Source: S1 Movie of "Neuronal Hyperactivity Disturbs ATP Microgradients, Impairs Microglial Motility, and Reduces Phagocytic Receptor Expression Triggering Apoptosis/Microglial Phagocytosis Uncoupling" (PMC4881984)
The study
The authors examine how microglia, the brain's resident phagocytes, deal with dying cells in mouse and human hippocampus under several conditions. One is a mouse model of temporal lobe epilepsy, made by injecting kainic acid into the hippocampus.

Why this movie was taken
It is the control recording, from a mouse given saline into the hippocampus one day earlier; a companion movie shows a kainic acid mouse. The mice are 2-month-old CX3CR1-GFP/+ animals, in which all microglia express GFP (white here). The cortex of the live, isoflurane-anaesthetised mouse was imaged by two-photon microscopy through thinned skull. Single panel. Z-stacks (1 µm steps) were taken every 1.5 min for 13.5 min, giving 10 time points; whether each frame is a projection is not stated for the movie, though the matching figure shows projections. The printed clock runs 00:00 to 13:30; the caption calls it hr:min, but the methods show it is min:s. Scale bar 20 µm according to the caption.

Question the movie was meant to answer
How, if at all, do microglial processes change in length and position over several minutes in the cortex of a saline-injected mouse?

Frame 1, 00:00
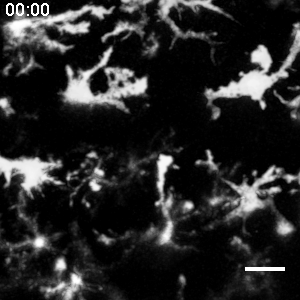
Microglia, the brain's resident phagocytes, occupy this patch of living cortex, and their cytoplasmic GFP, expressed from the Cx3cr1 locus, outlines somata and processes. The neurons, astrocytes and vessels between them are unlabelled, so the dark spaces are probably packed with tissue. In healthy cortex, earlier imaging showed that microglial somata stay nearly still while actin-driven processes extend and retract by micrometres within minutes, sampling synapses and debris. Purinergic signals such as ATP and ADP can steer those processes toward injury or dying cells, and reaching a target is the first step of phagocytosis. This recording asks how much the processes move after saline alone, giving a baseline for the seizure model.

At this moment the cells are branched but varied. The microglion in the close-up sends several processes from a compact soma, some forked or ending in swollen tips, as probing processes often do. Others carry stout arms, one with a perforated, sheet-like expansion. A slender element stretches between them with no obvious soma, so it could be a thin cell or a single thick process. Some thick shapes could reflect a mild response to surgery or skull thinning, or could be macrophages near the brain surface, which also express CX3CR1. One time point cannot tell which tips are growing, retracting or stable.

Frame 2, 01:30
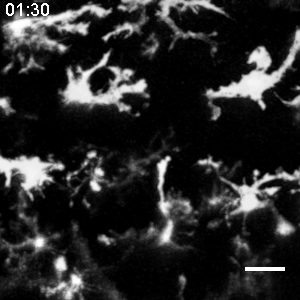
The microglia remodel their processes within 90 seconds while their somata stay in place, so movement is confined to the arms, as expected of surveying cells. The microglion with the perforated sheet changes most: the sheet breaks up into separate lobes, the gap beside the soma opens into a rounder space roughly 12 µm across, and new fine extensions appear at the edge farthest from its soma. Actin turnover probably drives this, with membrane withdrawing in one place and protruding in another. The rounded gap could fit around an unlabelled cell body or vessel, but nothing here shows engulfment.

Elsewhere, the branched microglion of the close-up shortens one prong of a forked tip by about 3 µm and reshapes its opposite forked arm into a slimmer arch, and a fine terminal branch of the cell at the top pulls back by several micrometres. The slender element's broad end narrows, while a ruffled expansion appears beside its middle. Small focus shifts could mimic some thinning, but neighbouring processes changing differently favour real motility.

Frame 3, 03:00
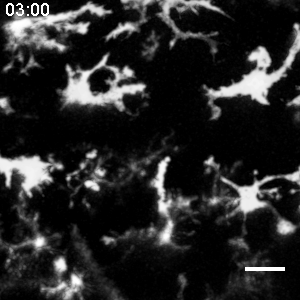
The microglia keep surveying: extension and retraction occur side by side within single cells while the somata hold position. The branched microglion pulls in the outer prong of its forked process by about 4 µm, leaving a compact, upturned tip, and on its other side a blunt, spear-shaped process gives way to several thin fingers. This is probably local actin remodelling, with no shared direction that would suggest recruitment to one target.

The microglion above it replaces a narrow spur with a broader, wedge-shaped one, and a fine curved process from the cell at the edge withdraws by roughly 6 µm. The slender element thickens along its upper half and grows small side bumps, while the ruffle beside it flattens or leaves focus.

The rounded gap in the perforated microglion persists, with a small projection now entering it. That fits membrane wrapped around something unlabelled, but its contents remain unknown and engulfment is not shown.

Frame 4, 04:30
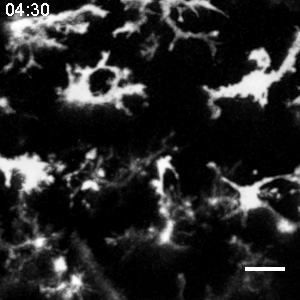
The microglia continue to remodel without moving their somata, and the fastest change is now in the slender element. Its straight upper end splits into an arch, with a new side arm about 9 µm long curving down around a dark gap, while its middle thins and the ruffle beside it breaks into small lobes. Extension alone would need about 6 µm/min, well above typical baseline surveillance (about 2.4 µm/min on average for process tips in control hippocampal slices, PMC4634193), so the arm probably also formed by membrane separating from the existing shaft or entering the imaged depth. Such complete reshaping, with no clear soma, suggests this is more likely a thick process than a whole cell.

The neighbouring branched microglion withdraws its lower process by about 4 µm and loses a lobe from its upper tip. A small bulb above its soma stays put as its stalk fades, probably because the neck became too thin to resolve. The perforated microglion keeps its rounded gap but loses a delicate outer loop, and its pointed spur turns blunt. Gains and losses still share no target.

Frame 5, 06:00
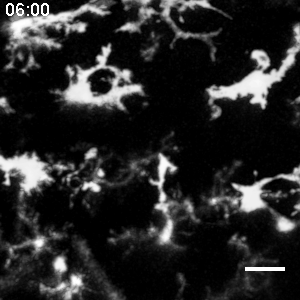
The branched microglion makes the largest withdrawal so far. Its upper process, which reached well beyond the soma, shrinks to a short pointed stump, losing nearly 15 µm of visible length in 90 seconds. That is fast for baseline retraction, so the dim outer segment may also have thinned or left the imaged depth. The stub beneath the soma disappears too. Above the soma, a faint stalk again links the small bulb to the cell, supporting a neck near the resolution limit.

In the slender element, the side arm shortens by about 5 µm into a hook and a thin spur emerges from the shaft, so the arch was a transient protrusion.

Growth continues elsewhere: the perforated microglion lengthens its blunt spur by about 4 µm and sends fine filaments from its opposite edge. Two lobes of the upper-right microglion curl into hooks, a cup-like shape that alone is not phagocytosis. Somata stay put, so this still looks like local, uncoordinated actin remodelling.

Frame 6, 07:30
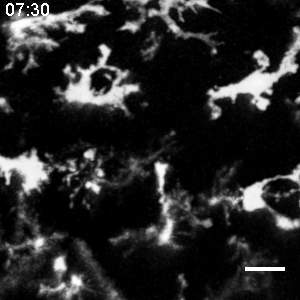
The branched microglion and the slender element mainly withdraw protrusions in this interval, while tips elsewhere grow, so across the field loss only slightly exceeds gain. The branched microglion absorbs its remaining pointed stump, roughly 6 µm, leaving a smooth soma edge. This strengthens the case that the earlier large loss included real retraction. Its small stalked bulb also vanishes, by retraction or by leaving the imaged depth, while its lower arm thickens and spreads outward from its swollen end. Its soma shifts by just under 1 µm toward the space between its two main arms; other somata hold position.

The slender element loses its hook and side spur, and its upper end drops by about 5 µm into a blunt tip, consistent with actin-based protrusions collapsing back into the shaft. Beside it, a faint process now ends in a brighter bulb about 4 µm farther out. The upper-right microglion rounds a pointed lobe into a knob and puts out a small new bump.

The perforated microglion keeps its gap, shortening one spur while lengthening another. Such mixed, cell-by-cell changes still suggest surveillance rather than recruitment to a shared target.

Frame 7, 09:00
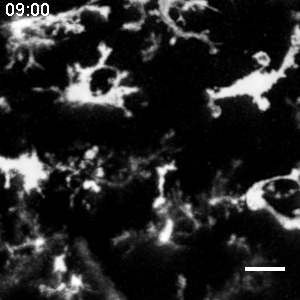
The microglia balance extension and withdrawal, again at scattered tips, but the branched microglion now also shifts its soma. Its smooth trailing edge pulls in by about 2 µm and the soma's centre moves about 1 µm toward the dark space between its two thick arms, while the lower arm thickens. Cytoplasm may be flowing into these arms, or cortical contraction may be rounding the soma; the other somata stay put.

The perforated microglion sends a thin filament outward from its far edge, gaining about 10 µm in 90 seconds. That is fast for surveillance, so part of it may have entered the imaged depth. Its upper spur forks and its gap stays open, although the small projections inside rearrange.

The slender element grows a side arm of about 5 µm from its blunt tip, close to where an earlier arm collapsed. Lower down, its shaft swells into a knob and then fades before the bright base, probably through local thinning or a focus change. The bulb beside it dims to a faint, detached-looking spot.

The upper-right microglion resorbs a small bump, while its upper lobe now forms a clear ring around a dark centre 2–3 µm wide. Membrane may be curling around something small and unlabelled, but no captured cell is evident. The cells still share no target.

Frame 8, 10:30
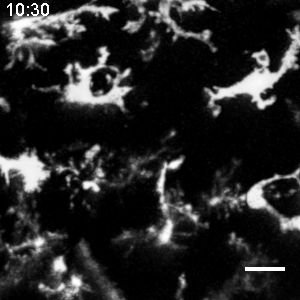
The microglia keep reshaping individual tips while their somata stay put, and the slender element is among the most active. Its new side arm advances about 5 µm and swells into a club, probably as actin-driven growth carries cytoplasm into the tip. Below it, the shaft's knob is gone and a thin, continuous strand again reaches the bright base. The break at 09:00 was therefore probably local thinning or a focus change, with the knob's cytoplasm perhaps redistributed along the shaft.

The upper-right microglion opens its rounded lower knob into a hooked arm, leaving a small notch beside the soma. Its upper ring becomes angular but keeps the dark centre, so the loop outlasts one interval without showing any engulfed cell.

The perforated microglion shortens one spur by about 3 µm and loses a small bulb from another. Its long outer filament persists, which supports a real process. Growth and withdrawal still point to no common target.

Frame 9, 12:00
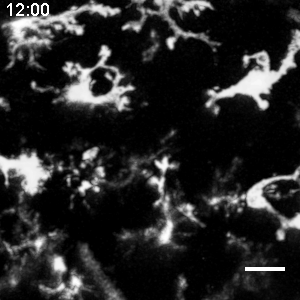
The microglia tilt toward extension, with newly covered area exceeding vacated area by about a third, while somata stay essentially in place. The slender element nonetheless withdraws most of its club-shaped side arm within 90 seconds of its peak, leaving a three-pronged tip, and puts out a knob about 5 µm long on the opposite side of the shaft. Reversing direction so quickly suggests exploratory actin protrusion rather than steady pursuit of a signal.

The upper-right microglion retracts its hook into a smooth knob. Its small ring keeps its dark centre, about 2 µm wide, and sends out a new arm from one side that bends down at a swollen tip. The ring is thus a lasting loop that can still grow protrusions, but no captured material is visible in it.

The perforated microglion loses one spur and spreads another into lobes, and its outer filament curls at the tip. The gap persists, though a projection inside it disappears. A side branch of the top cell, which had swollen weakly before, now ends in a large bulb, and the branched microglion buds a bulb about 5–6 µm long from its lower arm. These gains share no direction.

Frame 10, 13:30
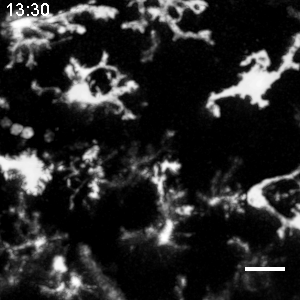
A separate set of cells probably enters the field: four smooth, round bodies, two bright and two dim, each about 5–6 µm wide, lie in a row between two microglia where nothing was visible 90 seconds earlier. They have no stalks and match no earlier process. They are probably GFP-positive blood cells in an unlabelled capillary, since in CX3CR1-GFP mice monocytes and some NK and T cells are also labelled (PMC5742122). One moving cell caught at successive depths of the z-stack could give the same row. Nothing shows them crossing the vessel wall or attracting processes.

The microglia continue surveying. The perforated microglion extends a lower lobe by about 5 µm into a splayed foot, loses the bulb from its upper spur, and regains projections inside its gap. The slender element regrows an arm toward its former club. The top cell's bulb disappears, so it was transient, while the bud on the branched microglion's lower arm narrows to a pointed peg but remains.

Across 13.5 minutes, most somata stay put while tips repeatedly extend and retract by micrometres without a common target, consistent with baseline surveillance. The branched microglion is the exception: it has lost its outer processes for good within this recording, and its soma has moved 3–4 µm toward the space between its arms.

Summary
Microglia survey cortex by remodelling actin-rich processes around nearly stationary somata. Cytoplasmic GFP reports cell shape, so actin and the signals steering it are inferred. From 00:00 to 03:00, the perforated microglion turns a sheet-like expansion into lobes around a rounded gap, while neighbours extend and withdraw separate tips. Around 04:30-07:30, the slender element makes and loses a side arm. Meanwhile the branched microglion withdraws the processes on its outer side; by 07:30 it is a smooth soma with two thick arms framing a dark oval, a form it keeps to 13:30. Its soma also moves 3–4 µm toward that oval, mostly between 04:30 and 10:30, while three other somata measured move about 1 µm or less. From 09:00 to 12:00, new filaments, clubs and knobs appear; clubs and knobs often vanish within one or two intervals, but a long filament and a small ring last. At 13:30, round bodies, probably blood cells, appear. The cells share no target, although the branched microglion changes directionally. No engulfment is seen.

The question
Processes change length and position continually: within 90 seconds, many tips extend or withdraw by about 3–6 µm, roughly 2–4 µm/min, close to the mean tip speed of 2.4 µm/min reported in control hippocampal slices (PMC4634193). Each interval vacates about 11–15% of the labelled area and newly covers about 10–19%, while most main arms persist. Extension and retraction coexist within single cells. The perforated microglion (00:00 versus 03:00) and the slender element's side arm (07:30, 10:30, 13:30) show this best. The branched microglion is an exception, with lasting net loss of outer processes between 03:00 and 07:30. In the companion kainic acid movie, vacated area is about half as large per interval, but that is one field each, with differently shaped cells. This movie clearly shows motility but only partly answers how much: the largest jumps (10–16 µm) may include depth changes, individual tips are not followed in depth, and one field cannot separate baseline surveillance from effects of saline injection, isoflurane or skull thinning; isoflurane is known to alter surveillance (PMC6513965).

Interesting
1. The branched microglion changes from many fine processes to two thick arms around a dark oval at least 18 µm across, cut off by the edge of the field (00:00, 07:30, 13:30). Faint beaded processes still cross the oval in projection. The cell may be wrapping a neuron or vessel, or reacting locally to injury. The simplification and the soma's shift are fairly certain; their cause is not. Label neurons and vessels, image the full depth, and block P2Y12, which should spare ordinary surveillance (PMC5783715).

2. The perforated microglion keeps a gap about 12–14 µm across from 01:30 to 13:30, while small projections inside rearrange. This could be lasting contact with an unlabelled cell body rather than engulfment. Confidence is moderate for persistence and low for contact. Neuronal, nuclear and cell-death markers, followed by electron microscopy, would identify the contents.

3. Four round bodies, each about 5–6 µm wide, line up at 13:30. They could be CX3CR1-positive blood cells in a capillary, or one moving cell caught at several depths. The companion movie also shows a smooth, process-free body in a single frame, which fits passing blood cells. Their sudden appearance is certain; their identity is only probable. Fluorescent dextran, individual z-planes and faster imaging would distinguish these.

